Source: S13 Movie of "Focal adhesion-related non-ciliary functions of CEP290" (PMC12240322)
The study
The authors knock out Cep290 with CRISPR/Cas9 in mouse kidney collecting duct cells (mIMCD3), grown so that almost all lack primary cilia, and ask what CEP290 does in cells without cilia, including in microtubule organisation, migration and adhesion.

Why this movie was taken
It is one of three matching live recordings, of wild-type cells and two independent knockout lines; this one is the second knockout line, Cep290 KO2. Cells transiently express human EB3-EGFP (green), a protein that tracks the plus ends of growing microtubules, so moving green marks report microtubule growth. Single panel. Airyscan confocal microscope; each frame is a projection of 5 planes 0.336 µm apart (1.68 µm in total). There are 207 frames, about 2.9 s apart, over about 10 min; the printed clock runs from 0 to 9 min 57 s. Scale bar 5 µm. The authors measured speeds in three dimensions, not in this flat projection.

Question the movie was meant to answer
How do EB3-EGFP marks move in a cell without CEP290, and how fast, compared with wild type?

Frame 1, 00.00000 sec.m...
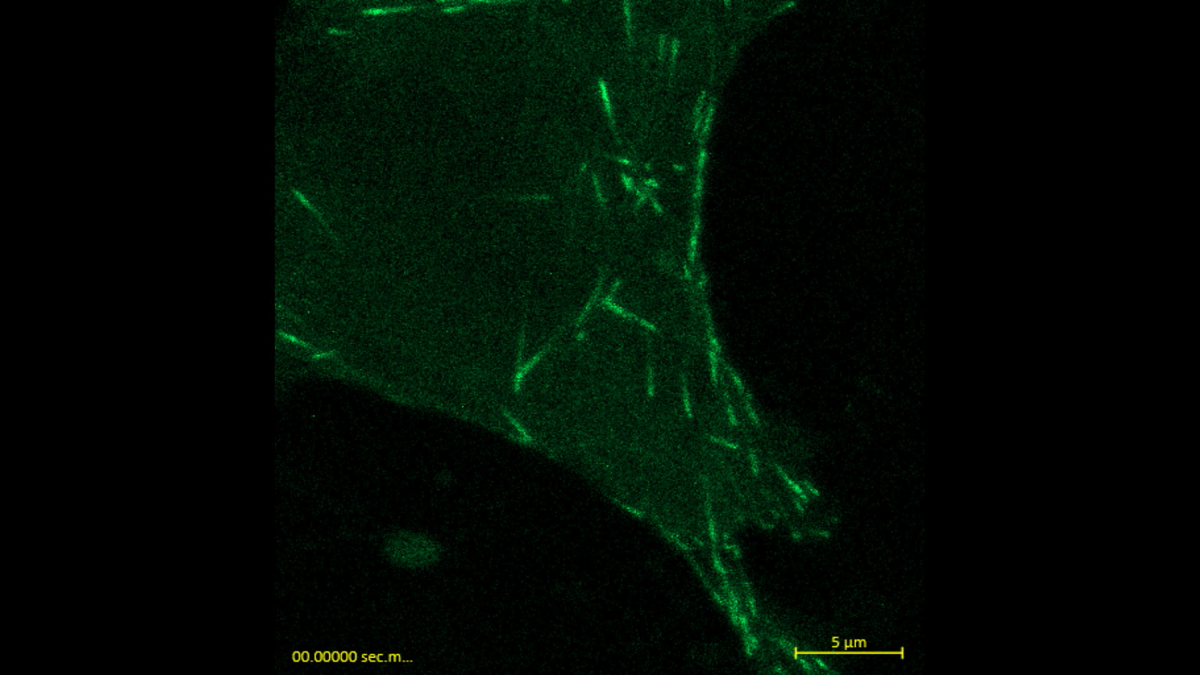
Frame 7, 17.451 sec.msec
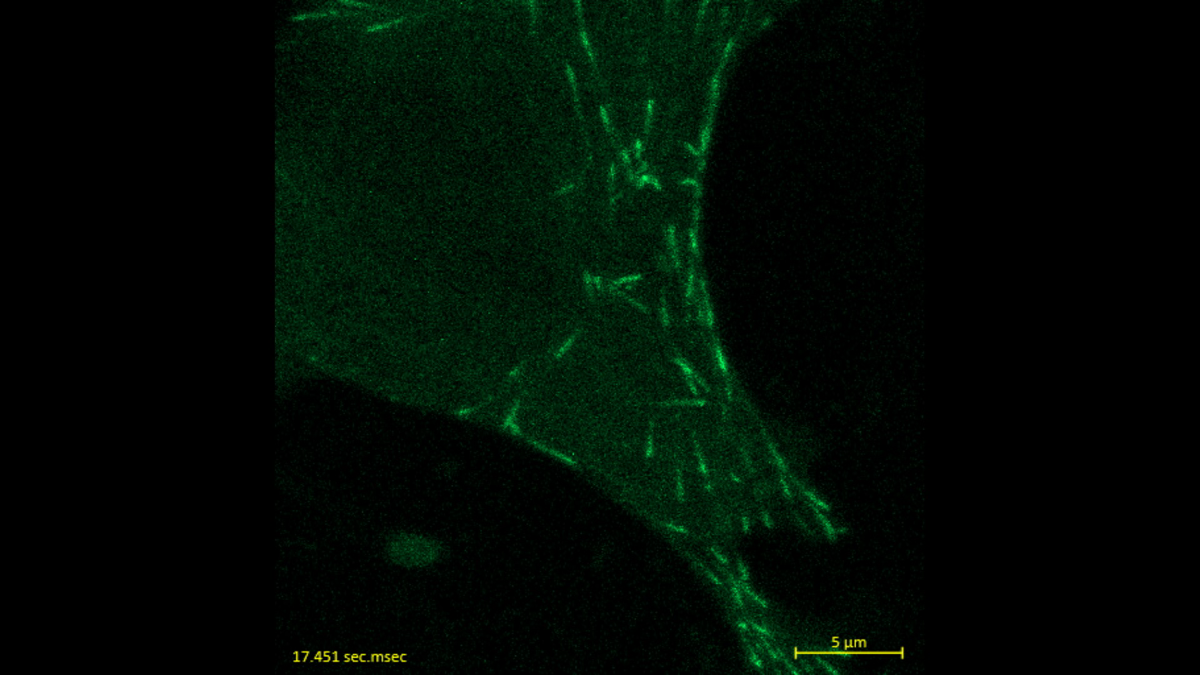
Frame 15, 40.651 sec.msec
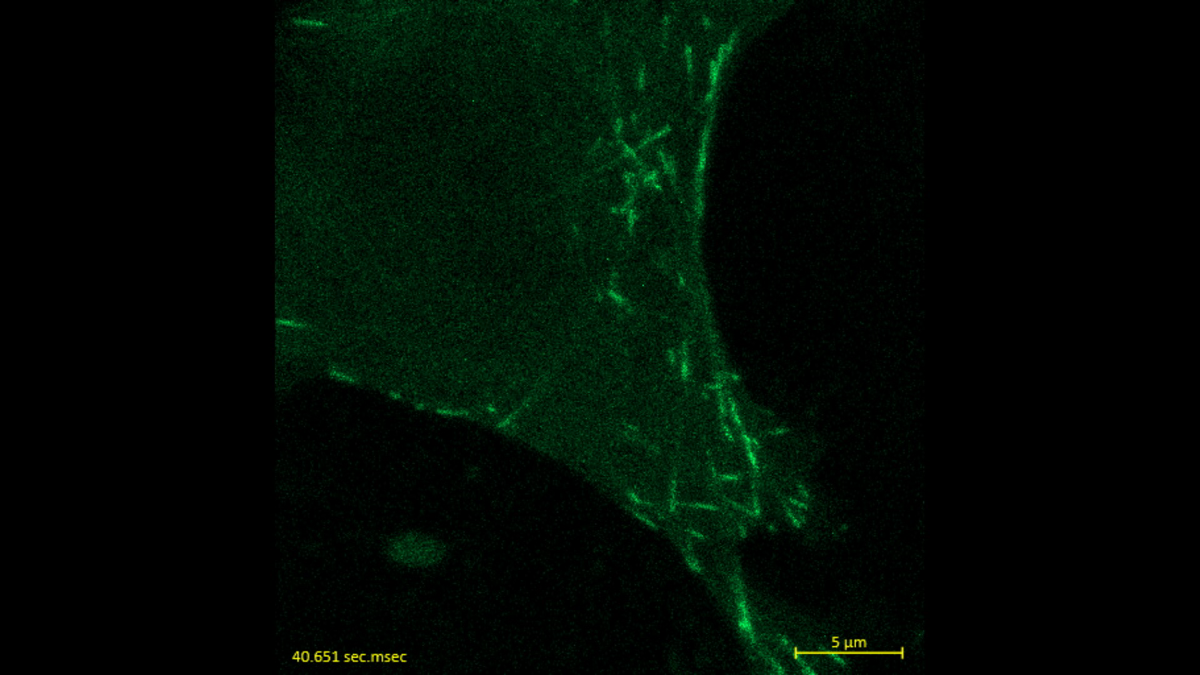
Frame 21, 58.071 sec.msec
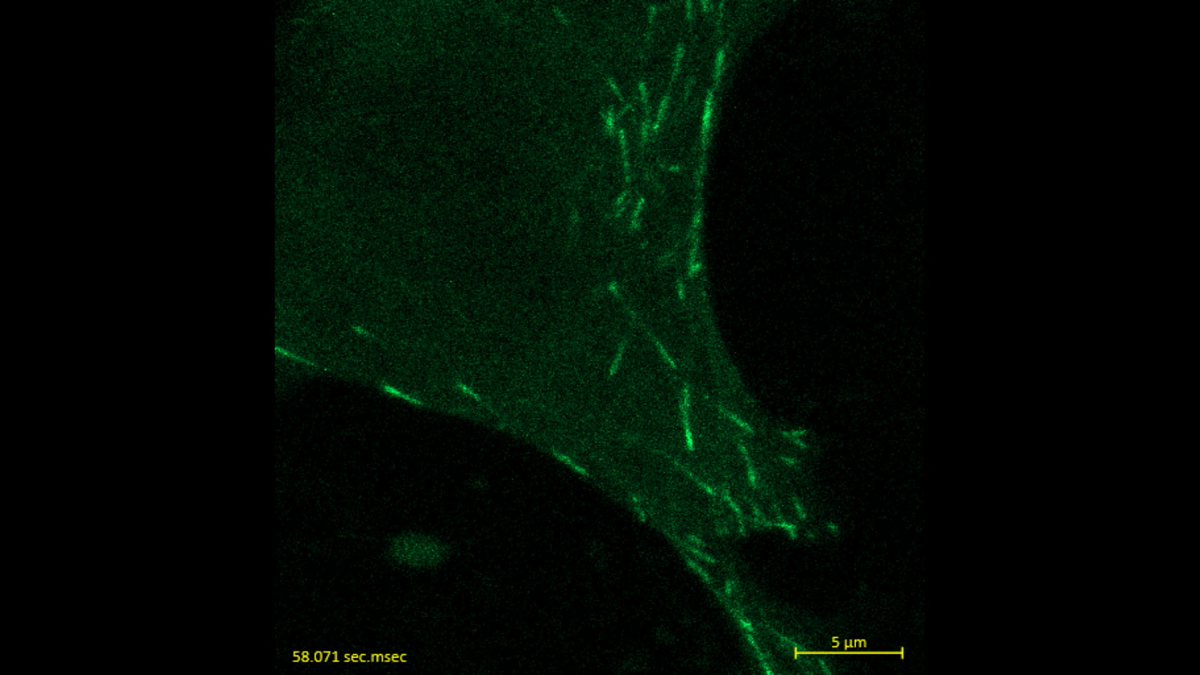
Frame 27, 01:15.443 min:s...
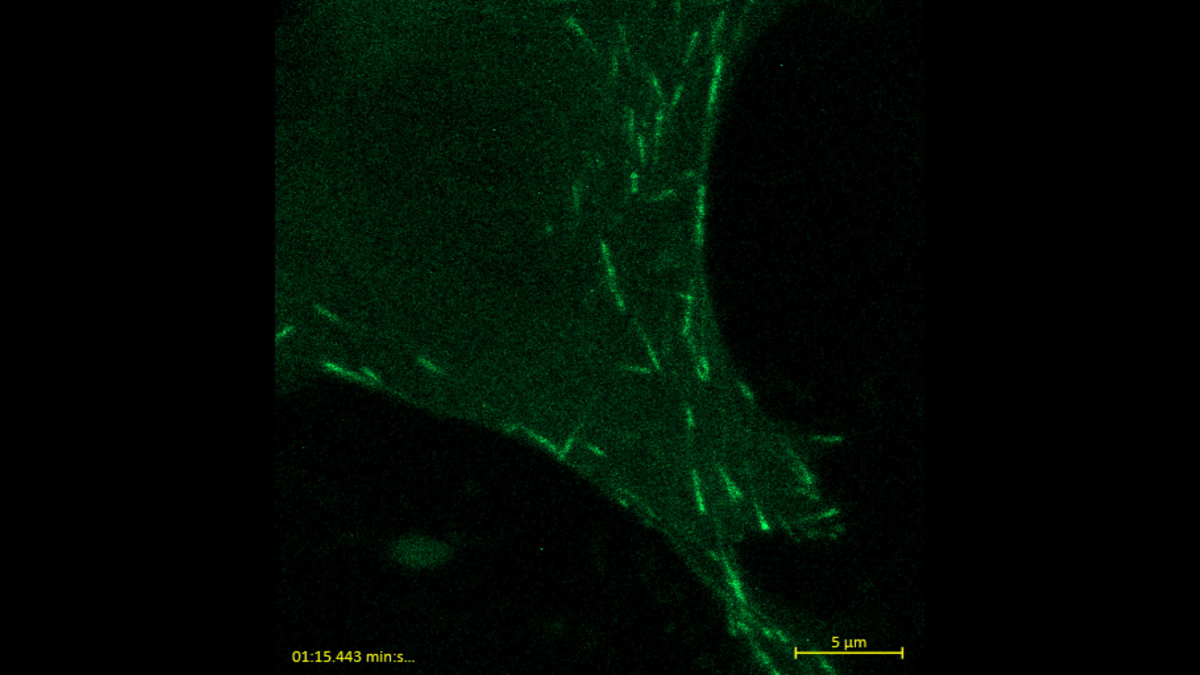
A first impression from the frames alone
Two separate, recurring microtubule growth foci in one interphase knockout cell. Comets repeatedly diverge from two places about 5 µm apart. The focus nearer the protrusions shows crossed or radial comets around frames 71-89, 114, 140-142, 158-159 and 201-207. The upper focus is compact in frames 1-15 and again around 136-142. Most ends followed near either focus leave it. A single centrosome gives one focus, so the second may be Golgi, a separated centriole, a pericentriolar or satellite cluster, or a bundle with frequent rescue. CEP290 is a satellite protein (established), so centrosome cohesion or dispersed nucleating material could be altered. That link is inference, and wild-type cells may also have two foci.

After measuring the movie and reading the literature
Two microtubule growth centres in one knockout cell
In one kidney cell lacking CEP290, microtubules grow out repeatedly from a tight centre and from a looser, shifting region about 5 µm away; normal cells of another type are known to show two such centres, so nothing here ties it to the missing protein.

Microtubules usually radiate from the centrosome, and EB3 marks their growing ends, so places from which EB3 comets keep leaving show where microtubules start. The first reader saw two such places in one Cep290 KO2 cell. The tests that would say what the second place is, or whether the knockout caused it (centriole and Golgi markers, many cells, a rescue), cannot be run on these movies.

What can be tested holds, with limits. I tracked comets through all 207 frames and projected their starts backward. Two places about 4.7 µm apart stand out, scoring 33.3 and 21.0, with the next peak at 6.7. At both, more tracks start and leave than arrive and stop (33 against 8; 27 against 9), throughout the movie. Such a surplus alone is not specific, since the margin bundle also has one. Shuffling directions removes the lower focus clearly and the upper narrowly, while three control places show nothing. At a fixed position the upper did not beat the largest of 200 shuffles.

The two are not alike. The lower is tight and radial, as a centrosome should be. The upper shifts by about 2 µm, is weak through frames 42-123, sends half its comets upward, and breaks into sub-peaks under stricter detection. It is compact in episodes such as frames 1-15 and 136-142. It is better called a loose source region.

The count is 1 of 1 KO2 cell, 0 of 1 KO1 cell and 0 of 1 wild-type cell. The contrast does not follow the knockout, and absence elsewhere is weak, because fields are cropped and the wild-type focus itself fades.

I favour a non-centrosomal source for the upper region, perhaps Golgi (about 50%), over a separated centriole (about 35%). Fig 1C marks two γ-tubulin spots in example cells of every genotype. A wild-type pair on ice lies about half a nuclear diameter apart, while the KO2 pairs are close. The passages I read use these movies only for speed.

The nearest paper, PMC6698575, lists 21 untreated 3T3 cells with two EB3 foci beside 41 with one. Golgi and centrosome sources have been separated with EB3 in other lines (PMC9782006), and about 5% of wild-type RPE1 cells have centrosomes over 2 µm apart (PMC4441491). All that is left as new is the sighting in one Cep290-knockout cell. The CEP290 link is an untested guess.

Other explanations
1. Separated second centriole or centrosome (normal variation, G2 or weak cohesion), about 35%. For: compact episodes; both foci drift rightward together; Fig 1C shows paired γ-tubulin spots, including a wild-type pair on ice about half a nuclear diameter apart (by eye). Against: origins spread over 2-3 µm and weak localisation through frames 42-123.
2. Bundle rescue or a crossing point without nucleation, about 10%. For: 18 of 34 tracks run upward; similar start surplus on the margin bundle; fixed-position shuffle not beaten. Against: other departures go sideways and down, and only 9 arrive against 27 leaving; margin-bundle place p=0.98 in the shuffle test.
3. Ends tilting into the 1.68 µm slab, about 5%. Not excluded in a projection; recurring departures in several directions fit poorly.
Separate question, the cause: CEP290 loss produced the second focus, about 7%. For: only the KO2 cell (1 of 1) shows it. Against: the KO1 cell (0 of 1) does not, and second foci or separated pairs occur without the knockout.

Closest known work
Nearest: PMC6698575 (opened), EB3 in untreated 3T3 fibroblasts, with alternative non-centrosomal MTOCs and a table listing 41 cells with one focus and 21 with two. Same: two sources of EB3 comets in one interphase cell. Left as new: only that it is seen in one Cep290-knockout mIMCD3 cell.
PMC9782006 (opened): EB3 comets plus fixation separate centrosomal and Golgi sources in BS-C-1 and Vero cells; identified by markers there.
PMC4441491 (opened): C-Nap1 knockout RPE1; mean centrosome distance 1 to 2.5 µm, about 35% over 2 µm against 5% in wild type. Different gene.
PMC8997944 (opened): CEP135 knockout RPE1, over 43% split, unequal PCM; loss of satellite proteins SSX2IP or WDR8 did not raise splitting. Different gene.
PMC9597181 (opened): cohesion review.
PMC9033585 (opened): CEP290 and satellites in aggresomes; passages read do not mention two microtubule foci.
PMC7290758 and PMC4639703: search openings only.

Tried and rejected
Single focus with chance crossings nearby: disfavoured by the region-wide shuffle and control places, though the upper passes only narrowly and fails to beat the largest fixed-position shuffle. One-directional bundle: disfavoured by direction spread. Start surplus as a stand-alone test: rejected, as the margin bundle scores similarly. A multi-setting robustness scan returned no output (probably timed out); one stricter setting replaced it and fragments the upper focus. Speeds not pursued: flat medians (wild type 0.157, KO1 0.138, KO2 0.146 µm/s) do not show the large difference in Fig 1E but are not comparable with the paper's 3D values, and the tracker may miss fast links. Searches found no direct report of CEP290 loss with centrosome splitting or two interphase centres.

